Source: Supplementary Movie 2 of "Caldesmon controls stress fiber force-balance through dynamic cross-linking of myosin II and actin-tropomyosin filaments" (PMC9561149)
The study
The authors use CRISPR/Cas9 to inactivate the Caldesmon gene in U2OS human osteosarcoma cells and compare knockout with wild-type cells in shape, contractility, stress fiber organization and movement.

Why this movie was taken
It is one of three wound healing movies (wild type and two knockout clones made with different guide RNAs). This one shows clone KO1. Cells grown as a uniform monolayer on a fibronectin-coated 12-well plate were scratched with a 200 µl pipette tip, leaving a cell-free strip. Single panel, phase contrast, 10x objective, no fluorescent marker. The magenta lines (apparently the wound borders) and the blue bar labelled "Wound width" are overlays, not cell structures; the white caption text is a software placeholder. The printed clock runs from 0 to about 24 h; the stated interval is 10 min, though 121 frames over 24 h suggests about 12 min. Scale bar 400 µm.

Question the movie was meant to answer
How do the Caldesmon-knockout cells and the cell-free strip behave over 24 h after the scratch?

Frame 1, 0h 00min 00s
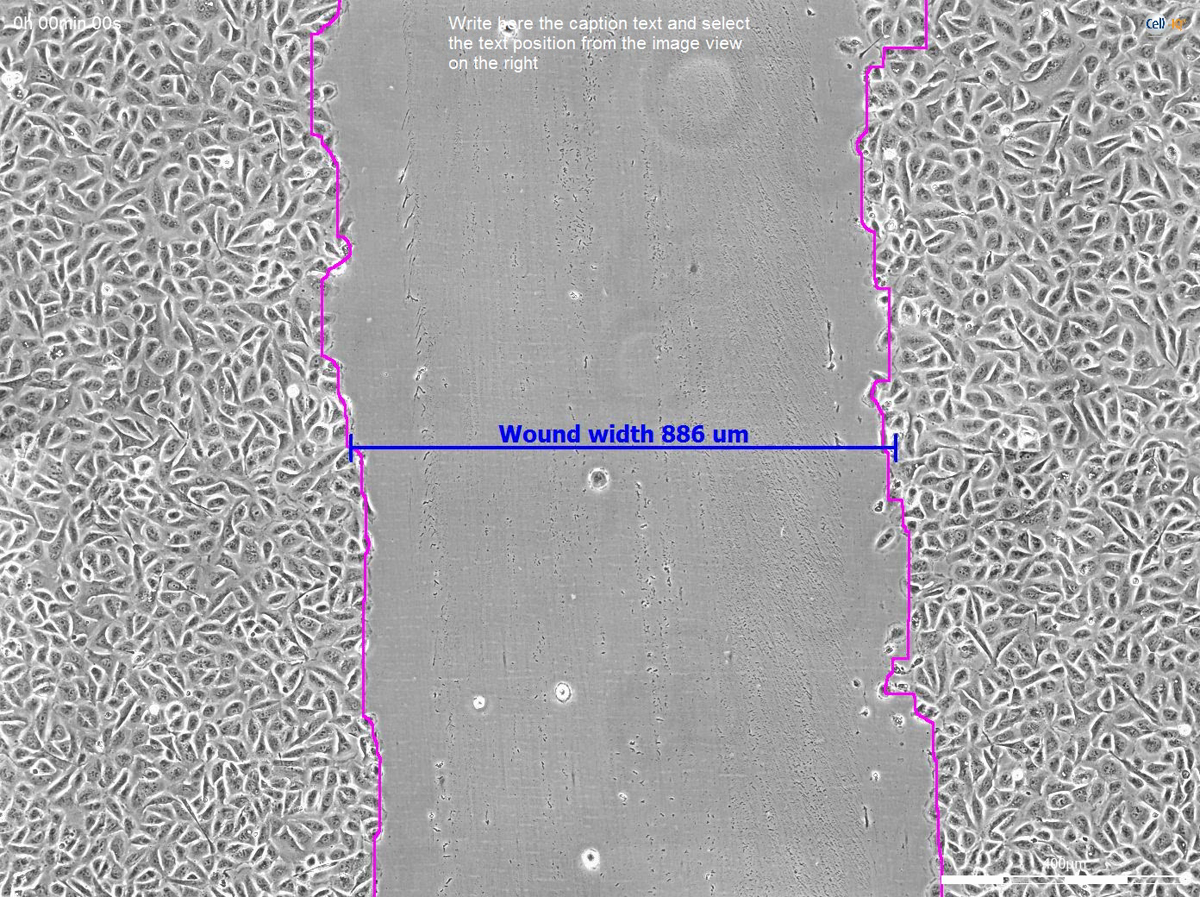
Two sheets of Caldesmon-knockout U2OS cells face each other across a strip from which the pipette tip has just torn their neighbours. U2OS cells are mesenchymal-like and loosely joined, so they typically close a gap by crawling rather than as a tightly sealed epithelium. Actin polymerization pushes out a lamellipodium, integrins grip the fibronectin, and myosin II pulling on stress fibers moves the cell body and frees the rear. Caldesmon binds both actin and myosin and, in biochemical work, restrains actomyosin activity; it also helps stabilize filaments. Its loss could therefore alter traction, adhesion turnover or polarity, and the scratch tests how cells without it respond to a free edge. Division and spreading may also help fill the gap over 24 h.

For now the cells have barely responded. The borders are abrupt, with no broad lamellipodia evident, and the measured gap is 886 µm. Behind them, closely packed polygonal to spindle-shaped cells point in mixed directions, so the sheet shows no obvious common polarity toward the wound. The strip holds only a few rounded, phase-bright cells, probably dislodged, and scoring that suggests the tip marked the surface; whether it also stripped fibronectin cannot be seen, nor can stress fibers at this magnification.

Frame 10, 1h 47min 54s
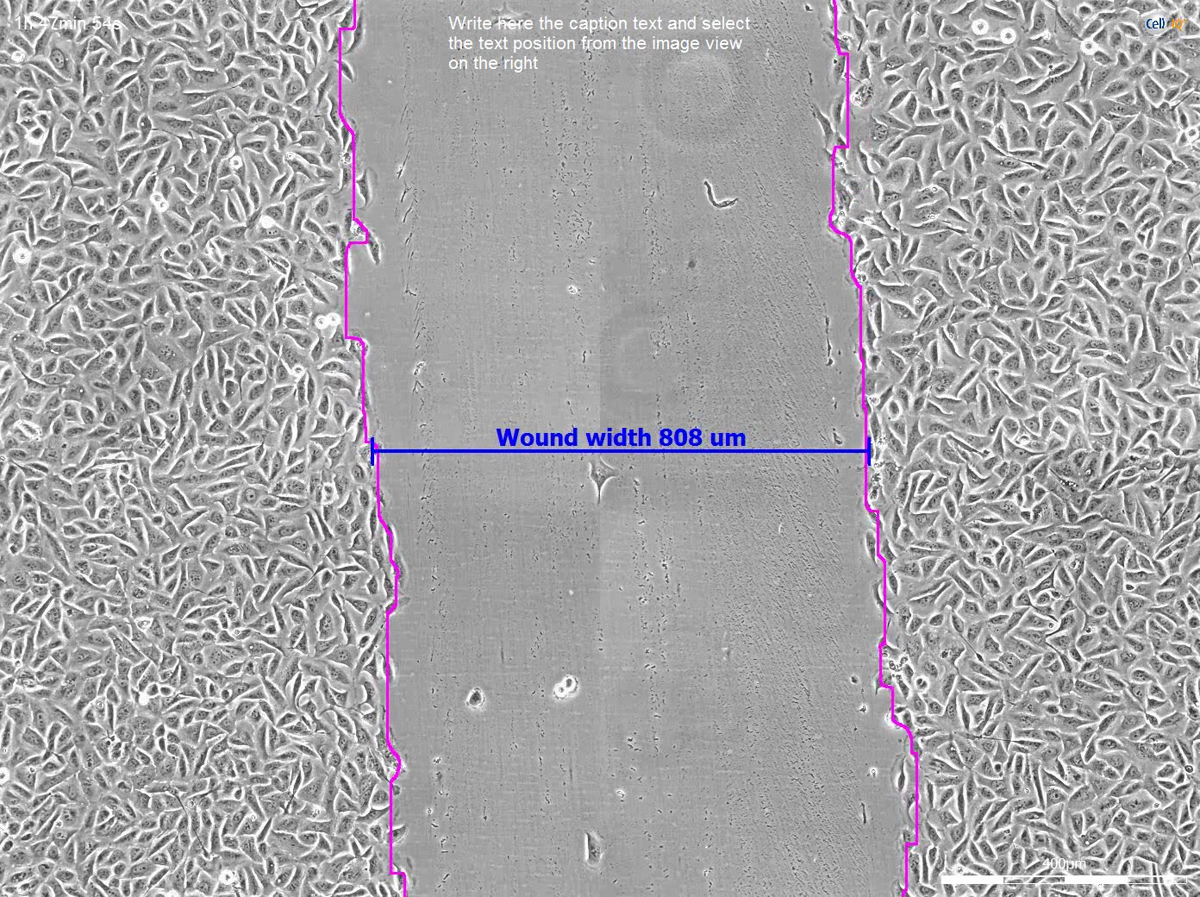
The cells on both sides have begun closing the wound almost without delay. The printed gap narrows from 886 to 808 µm; followed directly, the cell edges approach at about 37 µm/h, steadily, with the two sheets contributing equally. Caldesmon is therefore not required to start migration, though this clone alone cannot show whether losing it changes the speed. Only the front has responded so far: cells near the edge move inward at roughly 12 µm/h, whereas those about 450 µm behind show no net inward movement. The front rows stay attached to the sheet rather than scattering. Division is unlikely to drive such an early, even advance, so spreading and crawling of the front rows probably do, although lamellipodia are not resolved.

Several rounded cells stranded in the strip turn out to be alive. The central one flattens and extends pointed processes within about an hour, so the scraped surface still supports adhesion, easing the earlier concern about stripped fibronectin. Another flattens, rounds up again and becomes a bright pair, probably a division. Deep in the sheets, cells become more angular and elongated but still point in mixed directions, perhaps recovering from handling.

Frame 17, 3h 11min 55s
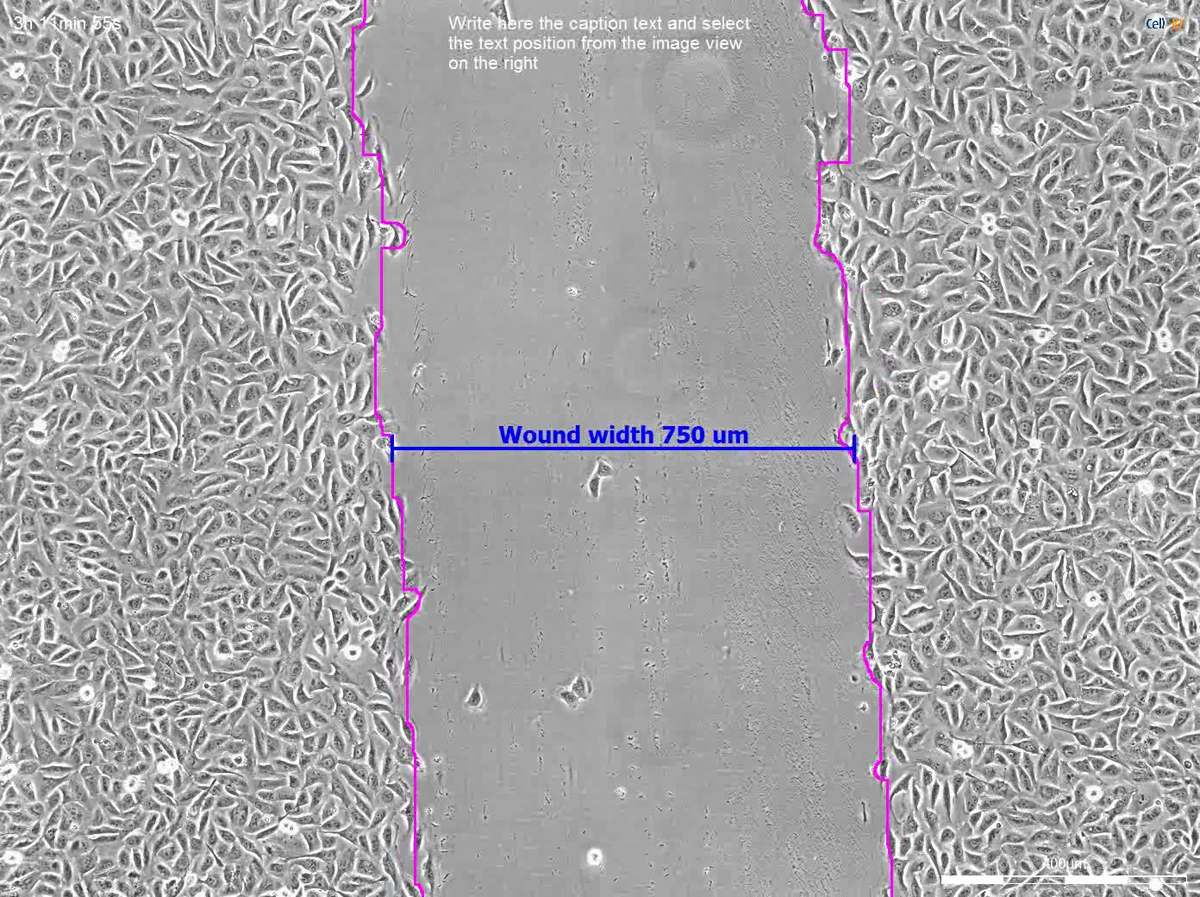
The knockout cells keep closing the wound at least as fast as before. The printed gap falls from 808 to 750 µm, and the cell edges approach at about 40 µm/h from both sides, so the brief stall near 795 µm is border-tracing uncertainty. Front rows now move inward at about 15 µm/h and rows 250 µm behind have begun to follow. The front is loosening: on one side, some spindle-shaped leading cells have moved ahead of their neighbours, leaving small gaps, and the traced border runs behind them. Many lie along the edge rather than pointing into the wound, so the advance is not yet strongly polarized.

The cells also divide without Caldesmon. The spread cell mid-strip rounds up, becomes a pair and flattens into two daughters within about an hour. The earlier bright pair has respread too, supporting its reading as a division, and the lowest stranded cell has just rounded up. Bright rounded cells are also more numerous in the sheets; those that become doublets are probably mitoses, the others may be loosely attached or dead. In normal cells, Cdk1 phosphorylation releases Caldesmon from actin during mitosis, so its dispensability here is plausible. Crawling probably still dominates closure.

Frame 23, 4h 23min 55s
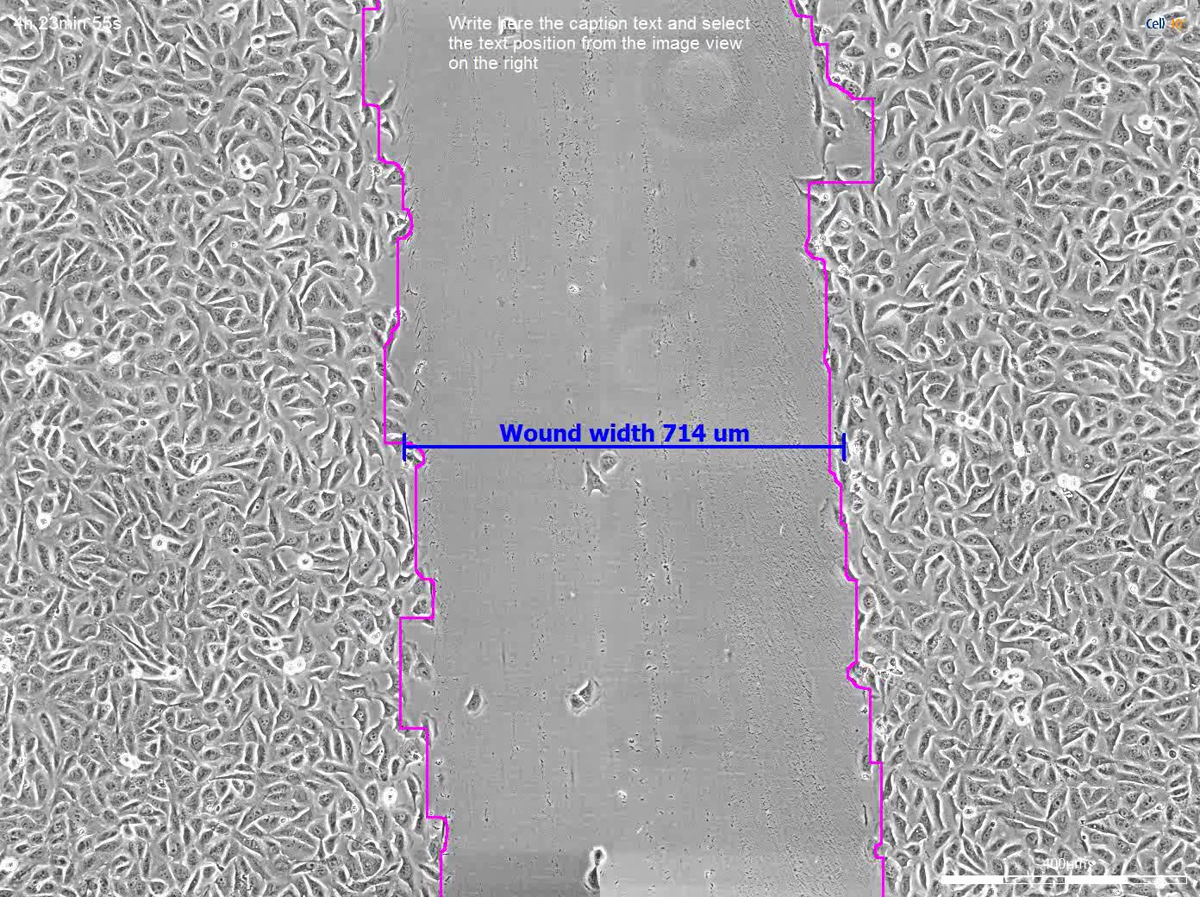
The Caldesmon-knockout sheets keep advancing from both sides by similar amounts. The printed gap falls from 750 to 714 µm, or 30 µm/h, but its trace wavers between 732 and 762 µm; the cell edges themselves still approach at about 40 µm/h, so there is no slowdown.

On the side where spindle-shaped cells had pulled ahead, many are now inside the continuous margin as cells behind close up, so they probably led locally without escaping. Elsewhere the front is still loose: gaps open behind some leading cells, and the border tracing jumps inward there. Few cells clearly point into the wound.

The lowest stranded cell became a doublet within about half an hour and then spread into an elongated pair, confirming the suspected division. The other isolated cells change shape but barely travel, while the margins move inward. Crowding and contact with neighbours behind probably bias the edge cells outward; isolated cells lack that cue.

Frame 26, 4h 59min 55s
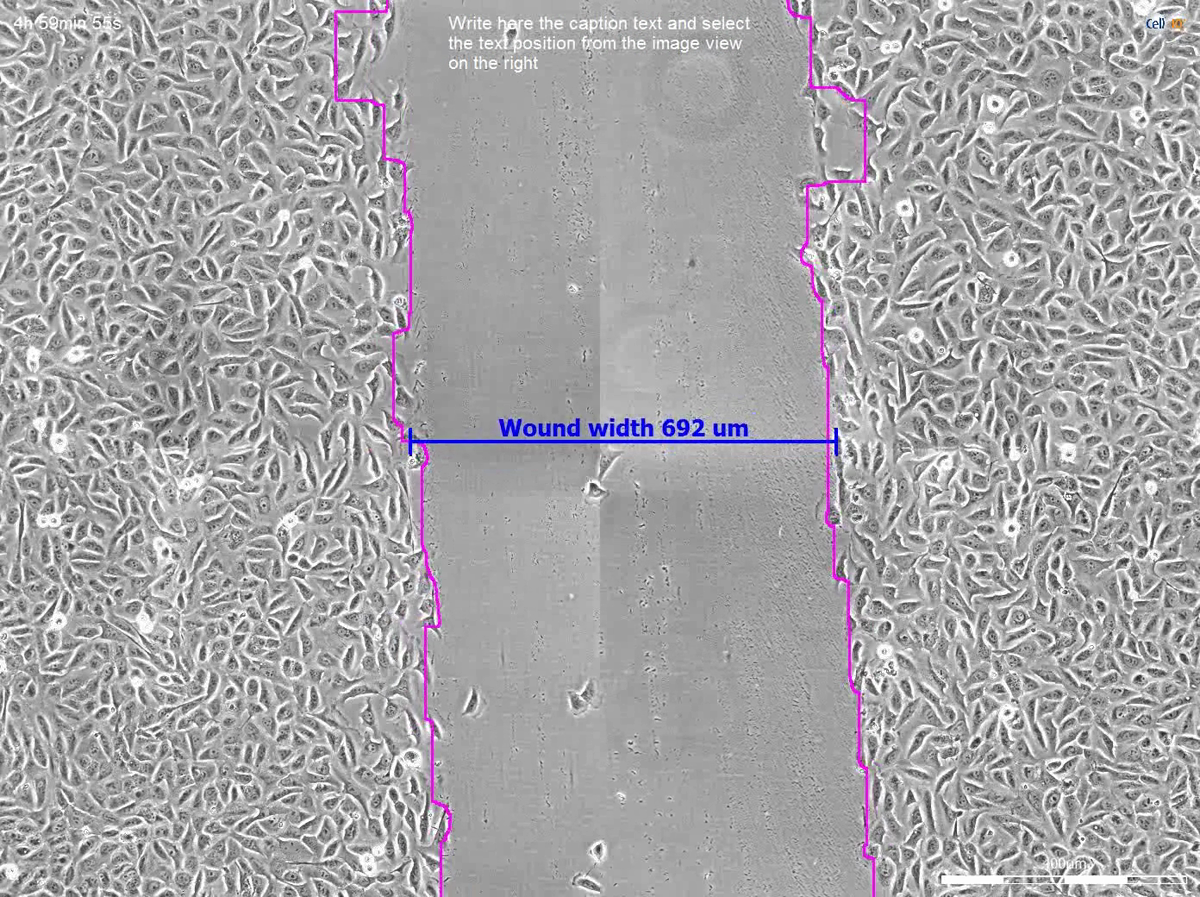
The Caldesmon-knockout sheets keep crawling inward from both sides. The gap falls from 714 to 692 µm, and the cell edges approach at roughly 30–37 µm/h, slightly below the 40 µm/h of the preceding hours but over too short a time to call a slowdown.

The front still advances by leading and filling in. On one side, cells that had moved ahead are now within the continuous margin. Higher on that edge, a new opening lies behind the leading cells, while a larger pocket on the opposite side persists behind its front row. Loose mesenchymal-type junctions probably allow such gaps without stopping the advance.

Mitosis is now clearer within the sheet: several rounded cells become doublets, and one pair is already flattening about 12 minutes after it first appears. This strengthens the reading that these bright cells are dividing. In the strip, the lowest pair of daughters has moved apart, though abscission itself is not resolved, and the central cells change shape with little net travel.

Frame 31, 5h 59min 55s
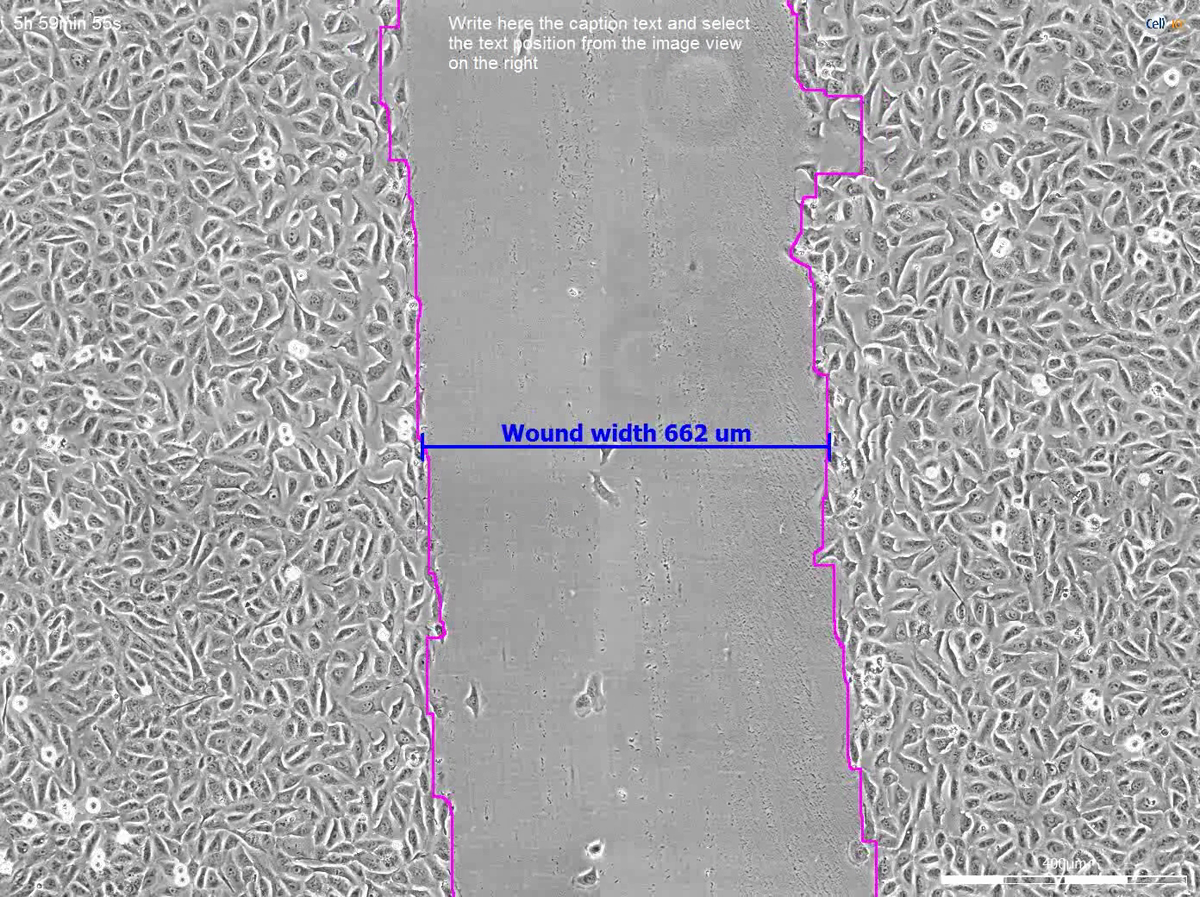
The Caldesmon-knockout cells keep closing the wound, now clearly more slowly, while some divide at its very edge. The printed gap falls from 692 to 662 µm with 10 µm wobbles, but the cell edges approach at only about 21 µm/h, about half the pace of the first hours. Both sides slow together. Meanwhile cells some 450 µm behind the edge have begun to drift inward, at about 3 µm/h since 4 h, so movement is spreading back into the sheet. The early pace probably included front cells flattening into the newly freed space; once they have spread, the rows behind must follow for the edge to advance.

One front-row cell rounds up and becomes a doublet within about 24 minutes, and two cells a few rows behind do the same. Rounding normally dismantles most focal adhesions and stress fibers, so a mitotic edge cell probably stops pulling for a time. The margin around it does not retreat, suggesting that traction is shared among many edge cells. The daughters have not yet respread, so they add little coverage so far.

The opening high on one edge has largely filled, whereas the opposite pocket persists, with only a sparse front row spanning it. The central stranded cell stretches into a spindle but barely travels.

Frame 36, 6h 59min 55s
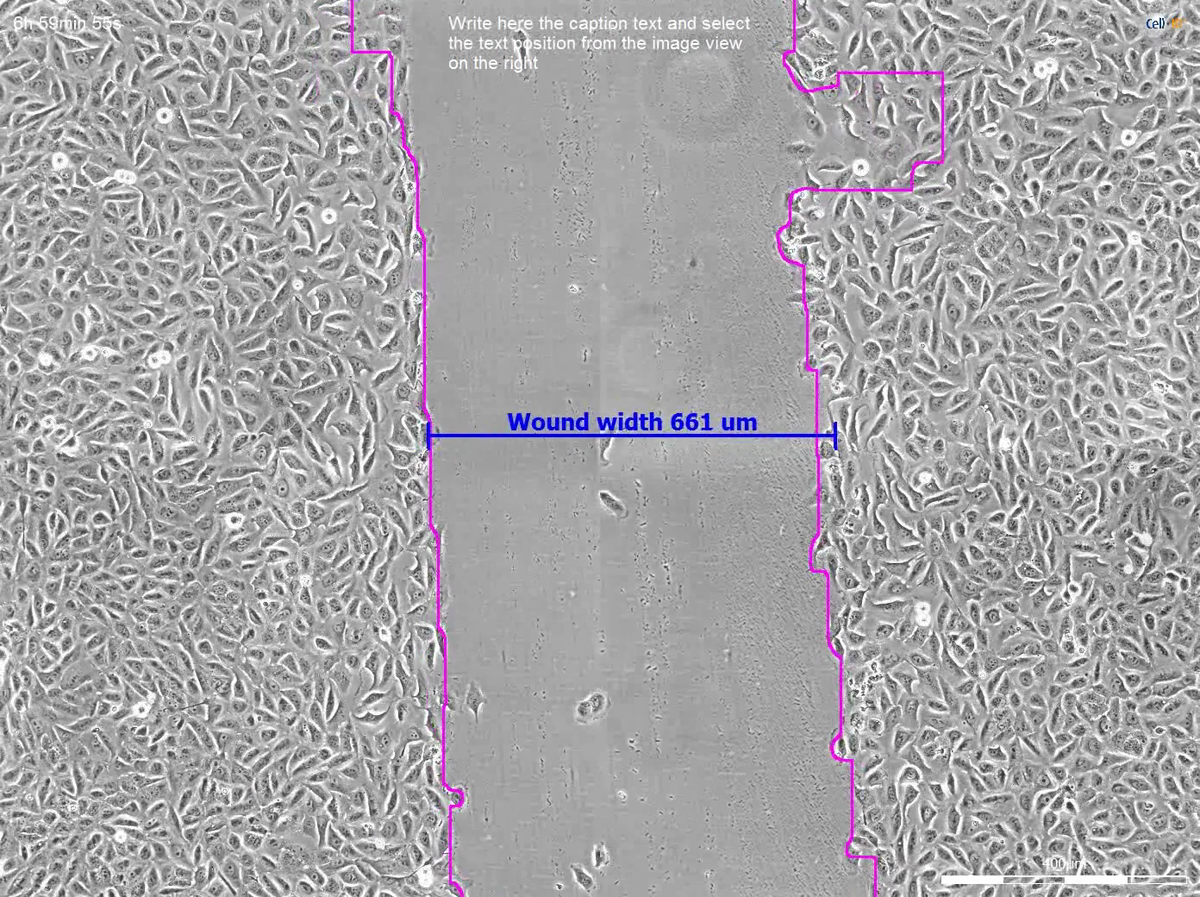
Both knockout sheets still creep inward, even though the measured gap hardly changes, going from 662 to 661 µm after a brief rise to 675 µm. That plateau is a tracing effect: the border now cuts deep into the loosely filled pocket in one sheet, and the averaged width bar ends behind the real front row. The facing margins themselves come closer by about 20 µm, the same reduced pace as in the previous hour, so closure has neither stopped nor slowed further.

The pocket holds spread cells with bare substrate between them, so the sheet is probably thinning there as leading cells outpace those behind. The opposite opening, which I called largely filled, is outlined again and still seems sparse.

Mitotic cells return quickly to the sheet. A few rows behind the edge, a rounded cell becomes a doublet and loses its bright rounded form about 24 minutes later, presumably by re-adhering. The stranded central cell turns compact and shifts slightly, still without persistent direction.

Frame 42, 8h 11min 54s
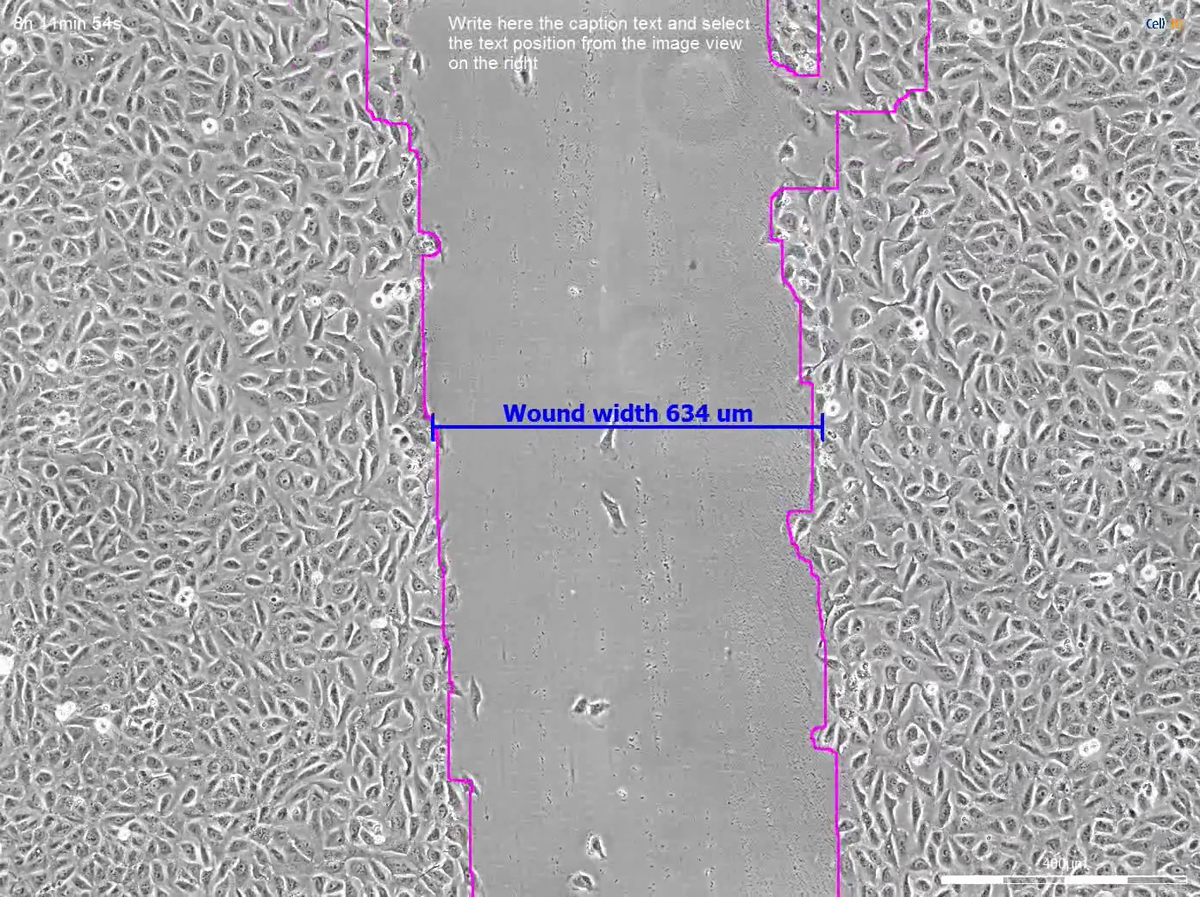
Both knockout sheets continue to crawl in, and cells are re-covering the loose pocket from behind while its front stays sparse. The measured gap falls from 661 to 634 µm, after a low of 622 µm. The final rise is a tracing effect, since the border now loops behind leading cells just above the pocket. The facing margins approach at about 22 µm/h, so the earlier plateau was not an arrest, and closure now runs steadily at roughly half its initial rate.

Division now helps locally. A rounded cell inside the pocket becomes a doublet and flattens within about 50 minutes, leaving daughters on bare substrate. Another, a few rows behind the edge, rounds up and forms a doublet in roughly 36 minutes. Bright cells newly clustered behind the opposite margin are probably mitotic too.

One stranded cell stretches from a compact oval to an angular form, but the strip's isolated cells still barely travel.

